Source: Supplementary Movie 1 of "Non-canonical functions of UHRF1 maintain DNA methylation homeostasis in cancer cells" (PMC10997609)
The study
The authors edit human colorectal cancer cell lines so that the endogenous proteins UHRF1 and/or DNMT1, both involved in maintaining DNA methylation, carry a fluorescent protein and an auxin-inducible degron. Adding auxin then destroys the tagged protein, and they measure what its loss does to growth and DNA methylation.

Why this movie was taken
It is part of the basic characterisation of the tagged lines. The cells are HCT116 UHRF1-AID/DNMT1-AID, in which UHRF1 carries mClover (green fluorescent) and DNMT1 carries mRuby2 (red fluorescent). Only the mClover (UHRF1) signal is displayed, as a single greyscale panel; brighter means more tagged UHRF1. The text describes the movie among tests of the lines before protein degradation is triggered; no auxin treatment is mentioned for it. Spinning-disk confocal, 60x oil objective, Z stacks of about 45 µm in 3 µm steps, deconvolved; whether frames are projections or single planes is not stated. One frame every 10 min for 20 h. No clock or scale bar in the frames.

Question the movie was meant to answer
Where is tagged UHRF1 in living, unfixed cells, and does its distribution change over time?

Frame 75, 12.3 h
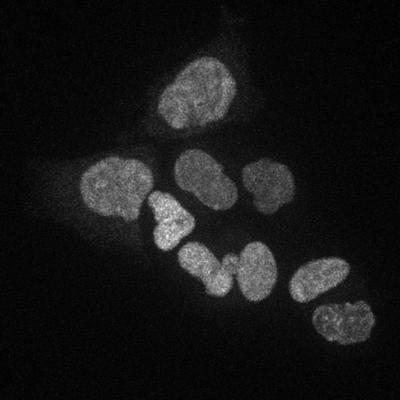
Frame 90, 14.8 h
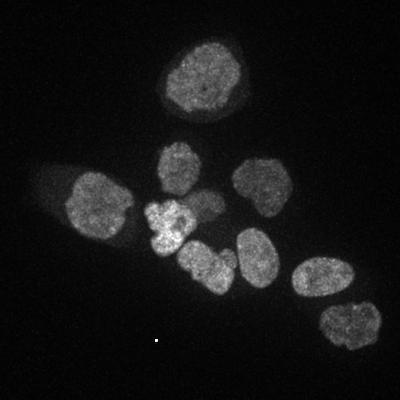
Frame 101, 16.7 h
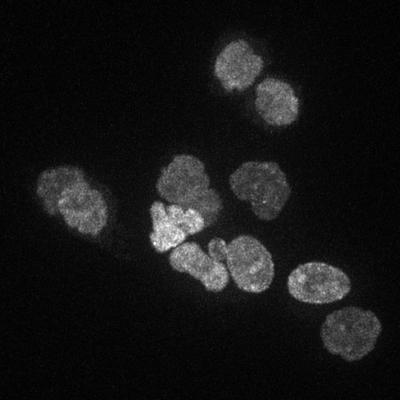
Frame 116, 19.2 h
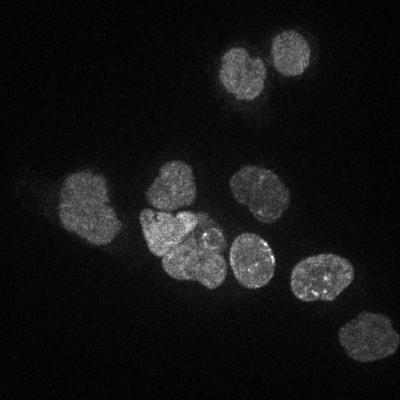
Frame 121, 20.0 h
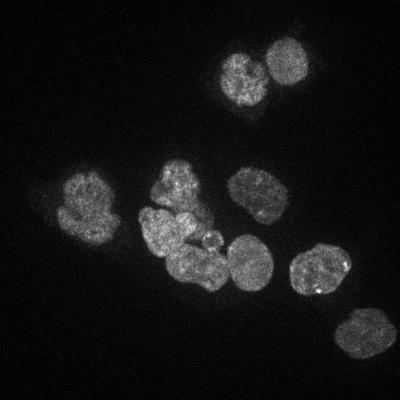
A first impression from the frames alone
Small body forms a UHRF1 rim and foci out of step with its probable parent nucleus. Frames: the body carries a sharp UHRF1 rim by 17.7 h and bright foci by 19.2 h, while the lower daughter's main nucleus stays even. The companion recording (notes) shows DNMT1 focal in the body too, and both proteins persist there after the oval neighbour has lost them. Knowledge: micronuclei can replicate late and with defective import. Inference: a micronucleus still replicating, or accumulating unresolved hemimethylated DNA, could pass on faulty methylation. Overlap with the dim nucleus at 18.2-19.3 h leaves ownership uncertain, and a rim could also be heterochromatin against the envelope.

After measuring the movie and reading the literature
One micronucleus shows late-S-like pattern before its nucleus
In one dividing cancer cell, a small extra nucleus that budded from a daughter nucleus gathered two DNA-methylation proteins into a rim and spots resembling late DNA replication, while its main nucleus stayed even until the film ended.

First, the limits. This is one micronucleus in one field; the other two movies are the same recording in other colours. No DNA, PCNA, EdU or lamin signal exists, so replication and methylation outcome are inferred or untested.

The body belongs to the lower daughter of the first division. It is visible as a bud on that nucleus at frames 43-54, separates by frame 72 and is followed to the end. Its DNMT1/UHRF1 ratio falls with the parent, 0.26 to 0.15 against 0.29 to 0.14, while that of the touching oval nucleus rises (correlations +0.87 and -0.81). The dim nucleus only overlaps it at frames 109-119.

Between frames 62 and 66 DNMT1 looks patterned in body and parent alike, probably early S phase. That synchrony is an eye judgement; the body's index is too noisy to date it. Later they diverge. From frame 100 the body has a rim of both proteins in 21 of 21 frames; the parent has a DNMT1 rim in 1 and a UHRF1 rim in none. From frame 103 DNMT1 foci exceed threshold in 18 of 19 body frames and 0 of 19 in the parent. At equal DNMT1 brightness the body's spots are about three times stronger, and the two proteins coincide around the ring. The observation is real.

The interpretation is only partly right. The rim-and-foci pattern is what the two full nuclei I could time show in late S, 13-14.5 h after their early pattern; the body shows it after about 6.5 h, and its parent not after 9.5 h. So the body is ahead of its parent, not behind, unless the parent is itself slow. The oval's earlier finish says nothing, as it is another cell.

The mother's micronucleus (frames 1-36, apparent G2) carries a UHRF1 rim with even DNMT1. A UHRF1 rim alone is thus a chromatin feature, in keeping with H3K9me3 enrichment in micronuclei and H3K9me3 colocalisation in these cells. Only the DNMT1 rim and foci point to S phase.

I favour early arrival at a late-S pattern through heterochromatin-rich content (about 50%); stalled replication or unfinished methylation is the main rival (about 27%). The foci never resolve before the film ends, so these cannot be separated.

The source paper reports only colocalising S-phase foci. Out-of-step micronuclear replication is known; I found no live record of these two proteins in a micronucleus. Many micronuclei with PCNA and H2B would decide it.

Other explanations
1. Stalled replication or unfinished maintenance methylation holding DNMT1 on hemimethylated DNA, about 27%. For: foci last from frame 103 to the end (3 h) without resolving; delayed replication in micronuclei is known. Against: total DNMT1 falls exactly with the parent; no end point is filmed. 2. The parent is late rather than the body early, within either reading: lobed nucleus, phototoxicity, and only 2 full nuclei as a clock. Cannot be excluded. 3. Heterochromatin against the envelope without S phase, about 13%. For: UHRF1 rim in the G2-like micronucleus. Against: no DNMT1 rim or foci there. 4. Body belongs to the oval cell, about 3%. For: near-identical timing (103 vs 102) and contact at frames 74-101. Against: bud origin and opposite DNMT1/UHRF1 trend (-0.81). 5. Rupture or engulfment by the dim cell, about 4%. For: overlap at 109-119. Against: rim precedes overlap, UHRF1 is retained (85-113 units from frame 100). 6. Noise, size or dimness, about 3%: rejected by matched discs.

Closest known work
Nearest opened: PMC8080619 (review, passages), which reports delayed replication in micronuclei, citing Crasta 2012 and Okamoto 2012 (neither opened). Same: micronucleus out of step with its nucleus. Differs: here the late-like pattern comes before the parent's, and the readout is UHRF1/DNMT1. PMC10322720 (passages): H3K9me3, H3K27me3 and H3K36me3 enriched in micronuclei; explains a UHRF1 rim, and the passages found have nothing on UHRF1 or DNMT1. PMC10322708 (passages): micronuclear chromatid poorly replicated, heritable silencing. PMC9440122 (passages): Uhrf1 as Dnmt1 cofactor in late S, ordinary nuclei. PMC9224279 (not opened): DNA methylation at rDNA in plant micronuclei. Left as new: a live record of both proteins in one micronucleus through this interval; none surfaced in checks, a title-and-abstract search only.

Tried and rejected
Noise, dimness and small size: rejected with size-matched parent discs, brightness-matched from frame 112, and with local discs in the two full nuclei. Channel bleed-through: the G2-like micronucleus has correlation only -0.01 to 0.25. Ownership by the oval: rejected by bud origin and DNMT1/UHRF1 trend. UHRF1 rim as a replication marker: rejected by the G2-like micronucleus. Lag behind the parent: not found, order reversed. A numerical onset for the body: failed, index too noisy at frames 62-80.

